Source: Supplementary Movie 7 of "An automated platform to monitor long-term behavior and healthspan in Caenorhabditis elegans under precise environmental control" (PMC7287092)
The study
The authors built an automated microfluidic system that houses single worms in separate chambers, controls temperature and bacterial food, and records each worm repeatedly, to study behaviour and ageing in different genotypes and environments.

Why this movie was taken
It is one of three example worms (Movies 7-9) kept at the lowest food level tested. One wild-type (N2) C. elegans sits in a circular chamber, 1.5 mm across, with liquid and E. coli HB101 flowing through. From L4 to day 1 adult it was kept at 20 °C and food density OD600 10; from day 2 adult at 25 °C and OD600 2.5. The compound C22 prevents viable progeny. Single greyscale view under red LED light, no fluorescent marker. Short clips (system recordings are 10 s at 14 fps, twice an hour) are joined from L4 to the end of life and shown at twice the speed. The printed label gives the stage or adult day; time jumps between clips. No scale bar.

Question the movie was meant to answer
How do one worm's appearance, posture and movement in the chamber compare across its adult life at this food level?

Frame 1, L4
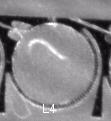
The system is one wild-type C. elegans, a nematode that moves with four longitudinal bands of body-wall muscle. Cholinergic motor neurons contract the muscle on one side while GABAergic neurons relax the other, and bends passing along the body push it through the liquid. The pharynx pumps in suspended E. coli and the intestine digests them, supplying energy for movement, growth and egg production. With C22 preventing viable progeny, this same individual can be followed alone until death. Its movement and posture will report jointly on neurons, muscle and energy supply, first with dense food at 20 °C, then from day 2 of adulthood with a quarter of that density at 25 °C. Warmth generally speeds worm ageing, so later changes cannot be assigned to food alone.

Now the animal is an L4, the last larval stage, still fed at OD 10. It is slender and a little over half the chamber's width along its curve, roughly 0.9 mm. One end is hooked and the rest bends gently the other way, a posture that suggests active, coordinated muscle, although a single frame cannot show motion. The mid-body stands out brightly, probably because intestinal granules and fat scatter light, while the tapered ends fade, leaving head and tail uncertain.

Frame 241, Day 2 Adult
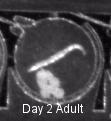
The worm has become a reproductive adult and now lives in thinner food. As an L4 it swam across the chamber, reversing its curvature as bends passed along the body. On day 1 it stayed beside the wall, shifting only slightly with tighter bends, perhaps dwelling in dense food, though one clip cannot establish a trend.

By day 2 its body is thicker and about 1.2 mm long, against 0.9 mm before. Adult *C. elegans* grow mainly by enlarging existing cells and filling the gonad and uterus. A lumpy mass, absent at L4 and small on day 1, is much larger on day 2. It is probably laid eggs clumped together; C22 stops them developing, not being laid. Bacterial aggregates could contribute, as single eggs are not resolved. The medium darkens because fewer bacteria scatter light at OD 2.5, so the worm's brighter look partly reflects contrast. Its hooked end shows that it can still bend sharply.

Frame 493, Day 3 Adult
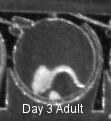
The worm switches from vigorous swimming on day 2 to staying in one place on day 3, with its motor system still working. Through the day 2 clip its body went from a hooked rod to a C draped over the mass, then to S-shapes, and it crossed open liquid. Motor neurons and muscle were therefore still alternating bends effectively, so the quiet day 1 clip was not the start of steady decline.

On day 3 the worm keeps one broad arch between the egg-like mass and the wall. The end by the mass shifts slightly, and the other end turns sharply at the wall. Earlier in the clip that end thinned to a dim tip beyond a bright spot. A tapering tail could look like this, but so could a head, where the clear pharynx meets the granular intestine, so head and tail stay unresolved. The worm may be dwelling, or be hindered by the mass. Confinement is another possible cause: the authors report that worms in this device pass from swimming to a crawling-like movement as they grow large enough for the chamber to restrict them. The clump moved as one piece on day 2, suggesting sticky cohesion, but now has a separate fragment. It shows no clear growth, so continued laying cannot be judged.

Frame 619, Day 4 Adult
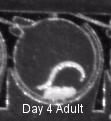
On day 4 the worm again holds its place, but its motor system can still reshape the body. For most of the clip it keeps a broad arch over the egg-like mass, with the thin end near the wall. It then lifts that end off the wall and curls it inward while bending the opposite end sharply beside the mass. Muscle at both ends is therefore still being driven, without the full-body swimming seen on day 2.

Most of the body stays clear of the clump, which weakens the idea that physical hindrance by it holds the worm there. Dwelling, confinement of the grown adult by the chamber, reduced motor drive from ageing, or scarce food remain possible. A bright spot with a dimmer tip beyond it lies beside the mass, but the wall end showed the same pattern on day 3, so it does not identify the head.

The clump is now one compact piece, and it covers less area than on day 2, roughly 0.15 against 0.2 mm². Loss of eggs to the flow, tighter packing or stacking in depth could each explain that. C22 damages the eggshell in other cultures [PMC10544340], so eggs may also break down. In other 25 °C cultures, laying falls around this age as self-sperm run out, but washout could hide new eggs.

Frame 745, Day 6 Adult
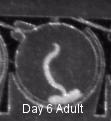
On day 5 the worm rests in a shallow S rather than swimming, yet its motor system still makes small local movements. The mid-body hardly shifts while the end away from the egg-like mass repeatedly bends a little toward and away from the wall. Lumpy bright patches persist along one side of the mid-body, perhaps eggs or oocytes held in the uterus or eggs stuck outside, but internal anatomy is unresolved.

By day 6 the worm reaches into open liquid, with opposite bends along the body and a hooked free end, so it can still form coordinated curves. Its visible length is about 1.1 mm, with the end at the mass possibly hidden, and there is no obvious wasting. The mass has moved along the wall and back between clips, and one end of the worm meets it each time. That revives the idea of sticky attachment. The touching end now tapers while the blunter free end fades, so it may be the tail, making feeding there less certain. The mass is shrinking rather than growing: it now covers about half its day 2 area. Eggs are therefore being lost, packed more tightly or broken down at least as fast as any new ones are added.

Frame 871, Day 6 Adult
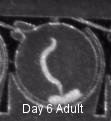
The worm is in a quiet bout, holding one S-shaped posture instead of swimming. In liquid, an actively swimming young adult usually bends about once or twice a second, but here no bend passes along the body. The whole curve shifts slowly, roughly 0.1 mm away from the egg-like mass, with its shape nearly unchanged. In crawling, bends would travel backward along the body. These move with it, so gentle flow or a slight push from the end at the mass is likelier. The held curve may reflect low, steady muscle tone or simply passive stiffness, so it does not show failing muscle.

As the body moves off, more of the end at the mass is exposed and straightens into a thin taper, strengthening its identification as the tail. Its tip stays at the mass, which does not move. That fits a sticky tether, but the tip could merely be resting there. The blunter free end, probably the head, keeps its hook and makes no clear foraging sweeps.

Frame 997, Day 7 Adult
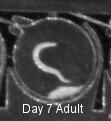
The worm has left its quiet bout and is active again on day 7, but the bending is uneven: one end swings while the mid-body stays curved to the same side. The end nearer the egg-like mass curls inward, extends outward, hooks inward again, then reaches back toward the mass, so motor neurons there still switch contraction between opposite muscle bands. The other end flexes less and the body barely travels. Bends may be starting at the mobile end and fading before the mid-body. Weaker motor drive or muscle could do this, and so could drag on the thicker trunk if the chamber confines it: in other work, raising mechanical resistance on a swimming worm gradually slows and shortens its bends [PMC4277086]. Brief full strokes could be missed.

The whole animal now hangs clear of the mass, so any day 6 tether was not permanent. Because it could have turned around between clips, my tail identification does not carry over; the greater mobility, and a dim tip beyond a bright spot, make this end possibly the head.

The body shows no obvious wasting. The mass, now compact, still covers only about half its day 2 area, so it gives no sign of continued laying.

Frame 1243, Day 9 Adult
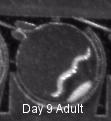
On day 8 the worm is in another quiet bout: its shallow S and hooked end hardly change, and only the thin free end flexes faintly, by about 0.02 mm. By day 9 its motor system still works locally but does not produce swimming. The end near the wall slowly turns from pointing outward to lying along the wall, while the rest of the body stays fixed. Head neurons can drive the neck almost independently of the trunk, so this could be slow searching if that end is the head, as the dim tip beyond a bright spot suggests.

The trunk now holds several tight, alternating bends, more like a stalled crawling wave than a swimming C. The authors attribute crawling-like behaviour in this device to confinement, so the short bends need not mean disease; uneven muscle tone, stiffening tissue or a simple pause could also hold them.

Bright patches appear at mid-body, one bulging from the side, perhaps retained oocytes, eggs or tissue at the vulva; sharper focus may exaggerate them. Length is not clearly reduced. The mass shifts along the wall between clips and now covers little more than a third of its day 2 area, so it offers no evidence of continued laying.

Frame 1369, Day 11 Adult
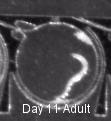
On day 10 the worm is in another nearly motionless bout, with its remaining motor activity limited mainly to its two ends. The trunk stays folded near the wall, with a sharp bend part-way along. The free tip slowly straightens from a small outward bend. In the last second or so it flexes again, while the opposite end, curled into a tight loop until then, opens into a looser hook and the folded body edges about 0.02–0.03 mm toward it. Muscle at both ends is therefore still driven, without a travelling wave through the trunk.

By day 11 the tight bends have opened into a broad C at one end and a gentler curve toward the wall. This argues against my day 9 suggestion that stiff tissue was fixing the posture, although flow or the wall could have moved the body between clips.

Bright beads now line the narrower end near the wall. They could be unevenly packed gut granules, pooled yolk or cuticle folds; other ageing worms accumulate yolk as the intestine deteriorates. Body length is not clearly reduced. The mass covers about half the area it did on day 10, from lost material or rotation.

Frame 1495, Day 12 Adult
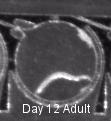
The motor system can still move the whole animal on day 11, slowly and without swimming strokes. Most of the movement comes in the first third of the clip, about 3 s, when the trunk swings and slides by 0.1–0.2 mm as its C opens and an opposite arch forms at mid-body. Bends seem to shift slightly toward the end in open liquid, as in slow forward crawling led by the wall end. Gentle flow could add to the displacement, but the changing curvature suggests active muscle. Later the wall end lifts free and straightens.

That end leaves a bright deposit behind, so I partly mistook wall material for the worm at the start of day 11. The deposit may have come from the egg-like mass, which lost about half its area between days 10 and 11.

By day 12 the worm spans the liquid in a broad arch, about 1.1 mm long, with a thin, probably tail, end at the wall. The beads are no longer distinct, making posture-dependent folds or focus likelier than a lasting yolk build-up, though granules could have shifted.

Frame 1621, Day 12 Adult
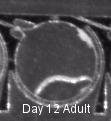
The worm is in a slow, low-output bout on day 12, easing its trunk toward the blunter end without any swimming stroke. The mid-body arch sinks and flattens, mostly early on, and the blunt end creeps about 0.07 mm to the wall. The bend pattern never reverses. Slow relaxation of muscle on the arch's inner side, a weak forward crawl or gentle flow could each produce so small a movement, so it does not establish failing muscle.

The thin end stays at the wall while the trunk slides, so more of it becomes visible, probably drawn out from along the wall. A bright, one-sided bulge where the body abruptly narrows travels with the trunk, so it belongs to the worm or is stuck to it. It lies well away from mid-body, which argues against the vulva. Packed gut contents or displaced gonad are possible, but internal organs are not resolved.

The egg-like mass is unchanged.

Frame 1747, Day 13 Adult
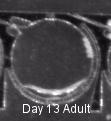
On day 13 the worm is in another quiet bout, but slow movement persists. It starts in one broad curve along the wall. Late in the clip one end and the mid-body peel about 0.05 mm into the liquid, opening a dark gap, while the opposite end stays put. The lifting end gains a slight counter-bend near its tip, favouring weak local muscle contraction over flow alone, though flow could help. No swimming stroke or travelling wave follows. Head and tail remain uncertain.

Three bright patches on the wall-facing side lift with the body, so they probably belong to it rather than the wall. They lie on the outer, stretched side of the curve, where folds would not be expected, so my day 12 preference for posture-dependent folds looks weaker. Retained oocytes, gut contents or pooled yolk fit better, and the brightest lies near mid-body, where the vulva would be.

The worm remains about 1.2 mm long, without obvious wasting. The mass has shifted along the wall without clear growth.

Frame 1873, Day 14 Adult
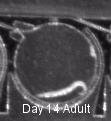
On day 14 the worm's motor system can still drive a large bend, the strongest movement since day 11. The worm first holds a mid-body arch with both ends at the wall, changing little. Then, over about 4 s, the crest of the bend moves some 0.4 mm across the chamber toward one end and sharpens into a hook, while the trunk behind straightens and gains a shallow counter-curve. This sequence needs muscle recruited in turn on opposite sides, so flow alone is an unlikely cause. It is still one slow, incomplete wave rather than repeated swimming strokes. The rest of the body is drawn only about 0.1 mm toward the hook, with the bend rather than against it, so the movement looks more like a turn than effective propulsion. Aged motor drive or weakened muscle could limit it, but so could confinement or a low-activity state.

Without a known head, this could be a tailward forward wave or a headward reversal. The three day 13 patches are no longer distinct; beads appear only briefly in the hooked end. That weakens retained oocytes as their source and makes view or posture more important. The body shows no obvious wasting. The egg-like mass looks smaller, from lost material or rotation.

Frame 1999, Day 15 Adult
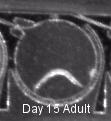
On day 15 the worm can still reverse a local bend and reposition its body, but it produces no swimming stroke. It begins as a broad arch, and one end then curls inward. After this slow curling, the whole body slides about 0.17 mm in roughly 1.5 s toward the opposite, tapered end, which reaches the wall. The curled end straightens, then swings outward by about 0.2 mm within half a second, the fastest change in the clip. The arch opens, the trunk shifts about halfway back and the tapered end leaves the wall. Muscle on the arch's outer side probably drove that swing, although release of inner-side tension or a push off the wall could have helped. The mid-body never reverses its bend, so the movement remains local. Individual movements can thus still be quick, even though they are no longer linked into repeated waves.

The mobile end is probably the head and the tapered end the tail, though the pharynx is unresolved. A bright stretch behind the mobile tip strengthens and fades within this clip, supporting tilt or focus over lasting yolk or eggs. The body shows no clear wasting. The mass, moved along the wall, shows no clear growth.

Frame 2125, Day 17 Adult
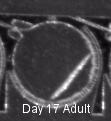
The worm has lost the bends it kept in every earlier quiet bout, but it is probably still alive. On day 15 muscle still held an arch; on day 16 the body lies almost straight between two points on the wall. No bend develops, yet midway through the clip the body makes one very small movement: it shifts by roughly 0.01–0.02 mm, more toward one end, and partly returns. The chamber itself stays still, so a weak muscle twitch is likely, although a small pulse of flow could do the same.

When neither dorsal nor ventral muscle pulls harder, the pressurised body and elastic cuticle tend to straighten the worm, so balanced or weak muscle tone would give this rod shape. Straightness alone does not mark dying: another worm in this study at the same food level lay nearly straight on day 11 and bent strongly again on day 14.

By day 17 the worm is still straight but lies about 25–30° steeper. Flow could turn a limp body this way, and so could its own movement between clips. Its length, about 1.1 mm, gives no clear sign of shrinkage or breakdown. The egg-like mass is no longer a distinct clump, probably washed away or spread along the wall.

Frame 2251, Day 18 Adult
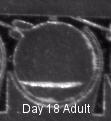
The worm is probably still alive on day 17, with motor output reduced to an occasional local bend. For most of the clip the straight body does not change. Then, near the end, the tip at the wall kinks toward the wall over a short stretch and brightens into beads, while the opposite end stays put. Within about 1.5 s the kink relaxes and the body is nearly straight again. A push from flow would tend to swing or bow more of the body, so a brief muscle contraction and release at that end is likelier, though flow against the tip cannot be excluded. A straight body can thus belong to a living worm with little muscle tone.

By day 18 the body has turned by about 50°, and one end now lies free in the liquid. It is almost straight, only faintly bowed. Weak movement or flow between clips could have turned it, so this single posture does not show whether it is alive. At about 1.2 mm, with a smooth, tapered outline, it shows no obvious shrinkage or breakdown.

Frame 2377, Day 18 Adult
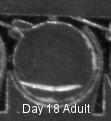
The worm probably remains alive on day 18: its nearly straight body develops one shallow bow, as weak, sustained muscle contraction would produce. It is still for the first 2 s or so. Then the mid-body sags about 0.05 mm toward the nearby wall within about 2 s, eases back slightly, and deepens again to about 0.06 mm. The end at the wall moves only about 0.01 mm and the free end about 0.04 mm. If flow were simply pivoting a stiff, passive body about the wall, the free end should travel farthest. Instead the curvature itself increases, so muscle on the inner side of the bow, facing the open liquid, is probably shortening. The start from rest and the brief easing also suit intermittent contraction better than a steady push. Uneven flow could still bend a limp body this way, so this is not proof of life.

The bow does not travel along the body or reverse to the other side, so the opposing muscle bands show no alternation. Unlike the brief tip kink on day 17, the change involves most of the trunk, but it is far weaker than the hook on day 14. Length and outline still show no obvious breakdown.

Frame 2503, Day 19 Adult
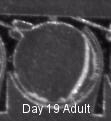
The worm shows no motor output in this day 19 clip, and whether it is alive is now uncertain. Neither end shifts and the shape does not change, unlike the slow bowing on day 18. Between clips the animal turned by nearly a right angle and now spans the liquid in a smooth bow, both ends at or near the wall. Weak movement could have turned it, but flow could also carry a limp body. Low muscle tone could hold the curve, or wall contact and passive stiffness could.

In other studies, dying worms briefly shorten as a wave of contraction passes through the body muscle, but in worms dying of old age the shortening is smaller and not seen in every animal [PMC5863043]. This one is about as long as before, which therefore says little about death; such a phase could also fall between clips. Most of the trunk scatters light more dimly and evenly than on day 18, possibly from tissue breakdown or simply tilt or focus. Two steady bright spots lie near one dim, tapered end, perhaps gut contents behind the pharynx, so that end may be the head.

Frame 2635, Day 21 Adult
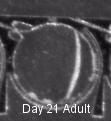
The worm shows no motor output on day 20 and is now more likely dead than alive, though a very inactive living animal could look the same. Throughout that clip neither end shifts and no bend forms. The body also keeps almost the same bow and place as on day 19, whereas in recent days it had turned markedly between clips. That persistence suggests muscle was no longer repositioning it.

By day 21 the body has moved about 0.15 mm at mid-length into open liquid. One end swung most, the end with the bright spots hardly moved, and the bow became slightly shallower. Flow pivoting a passive body would explain this, but a weak contraction between clips could too.

The bright spots persist through day 20 but are gone on day 21, so tilt or focus probably contributed and they identify the head poorly. The trunk is again bright and smooth and still about 1.2 mm long, weakening my day 19 suggestion of tissue breakdown.

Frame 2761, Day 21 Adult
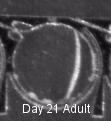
The worm shows no motor output in this day 21 clip: neither end shifts, the bow neither deepens nor relaxes, and no tip kinks. This is the third sampled day in a row without visible movement, after the slow bowing of day 18, so death is now the likelier reading. A few seconds still cannot exclude a living animal between rare contractions, and pharyngeal pumping, another sign of life, is not resolved here.

The smooth, bright body, still about 1.2 mm long, does not argue for life. The collagen cuticle can hold a worm's shape for some time after muscle and neurons fail, and passive stiffness with both ends at or near the wall could keep this bow without muscle tone.

Any flow during the clip does not visibly move the body. If flow caused the shift between days 20 and 21, it probably acted slowly or in a stronger pulse; a weak contraction between clips remains possible.

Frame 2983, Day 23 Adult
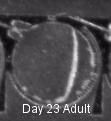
The worm shows no motor output on day 22 or day 23, making five sampled days in a row without visible movement within a clip, and it is now very probably dead. In both clips neither end shifts and the bow neither tightens nor relaxes. From day 21 to day 23 the body moves only about 0.03–0.05 mm relative to the chamber, while patches of wall material rearrange more, so flow nudging a passive body is enough to explain it.

A bright "foot" along the wall now joins the same end of the worm that carried the bright spots on days 19 and 20. If it were a newly bent tip, it would imply contraction after day 21. Counting it would lengthen the body by over 0.1 mm, so stuck wall material is likelier.

The body keeps its smooth outline and roughly 1.2 mm length. In other work, the tough collagen cuticle often outlasts the tissues inside, so an intact shape does not mean living muscle. The exact day of death remains unresolved; the slow bowing on day 18 is the last likely sign of muscle activity.

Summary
A *C. elegans* swims when motor neurons alternately contract opposing bands of body-wall muscle and pass the bends along its body; feeding supplies the energy. This worm bent and swam vigorously at L4 and grew from about 0.9 to 1.2 mm by day 2. It was quiet on day 1 but swam across the chamber on day 2. A probable egg mass had accumulated by day 2, then shrank to about half its area by day 6 and was gone as a clump by day 16. From day 3, held postures predominated, interrupted by local bending, such as the one-ended swinging on day 7. Its motor system could still move the whole body slowly on day 11, form a strong hook on day 14, and slide the body and swing one end quickly on day 15. By day 16 the body had become nearly straight, with at most a faint twitch. A tip kink on day 17 and stepwise bowing on day 18 were the last likely muscle activity. No movement was visible within the clips from day 19 to day 23, so the worm was very probably dead by the end. The exact day of death is unresolved: another worm at the same food level was motionless on days 20 and 21, then flexed its tip on day 22.

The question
The movie answers this partly. Appearance changes from a slender larva (L4 frame) to a thicker adult, then stays smooth and about 1.1–1.2 mm long, without obvious shrinkage. Posture goes from hooks, S-curves and arches (days 6 and 12) to an almost straight rod (days 16–18) and a fixed shallow bow (days 19–23). Movement goes from swimming (L4, day 2) to mostly local or slow bending (days 3–15), faint movement (days 16–18), then none. The decline is uneven, with quiet and active clips mixed. The early loss of swimming is not ageing alone: the authors attribute a change from swimming to crawling-like movement to confinement of the grown worm in the chamber. One worm, short clips and a simultaneous change of food and temperature on day 2 prevent attributing the decline to low food. C22 is a further influence, since it extended life and slightly slowed pharyngeal pumping in plate cultures [PMC10544340].

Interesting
First, local bending outlasted vigorous swimming (days 7 and 15). Coupling between neighbouring body regions may fail before individual muscles do, though confinement, low drive or missed active bouts could look the same. Confidence is low. Calcium imaging of motor neurons and muscle, with optogenetic stimulation at different ages and in deeper chambers, would separate these.

Second, the held bends disappeared between days 15 and 16, before the last likely movements on days 17–18. Losing resting posture could mark failing muscle tone shortly before death. However, a companion worm at the same food level lay nearly straight on day 11 and bent strongly on day 14, so straightness alone is not a death sign; lasting straightness over several days might be. Tracking curvature in many worms, with touch or light stimuli to confirm life, would test whether it predicts death.

Third, the probable egg mass shrank from day 2 onward. A companion at the same food level had lost most of its mass by day 5, and the mass of one worm kept at OD 10 also dwindled over its first days, so thin food need not be the cause. Washout, or breakdown of eggs whose shells C22 weakens, could outpace laying. Confidence is low. Counting eggs in the outflow while varying food, temperature and C22 separately would tell.

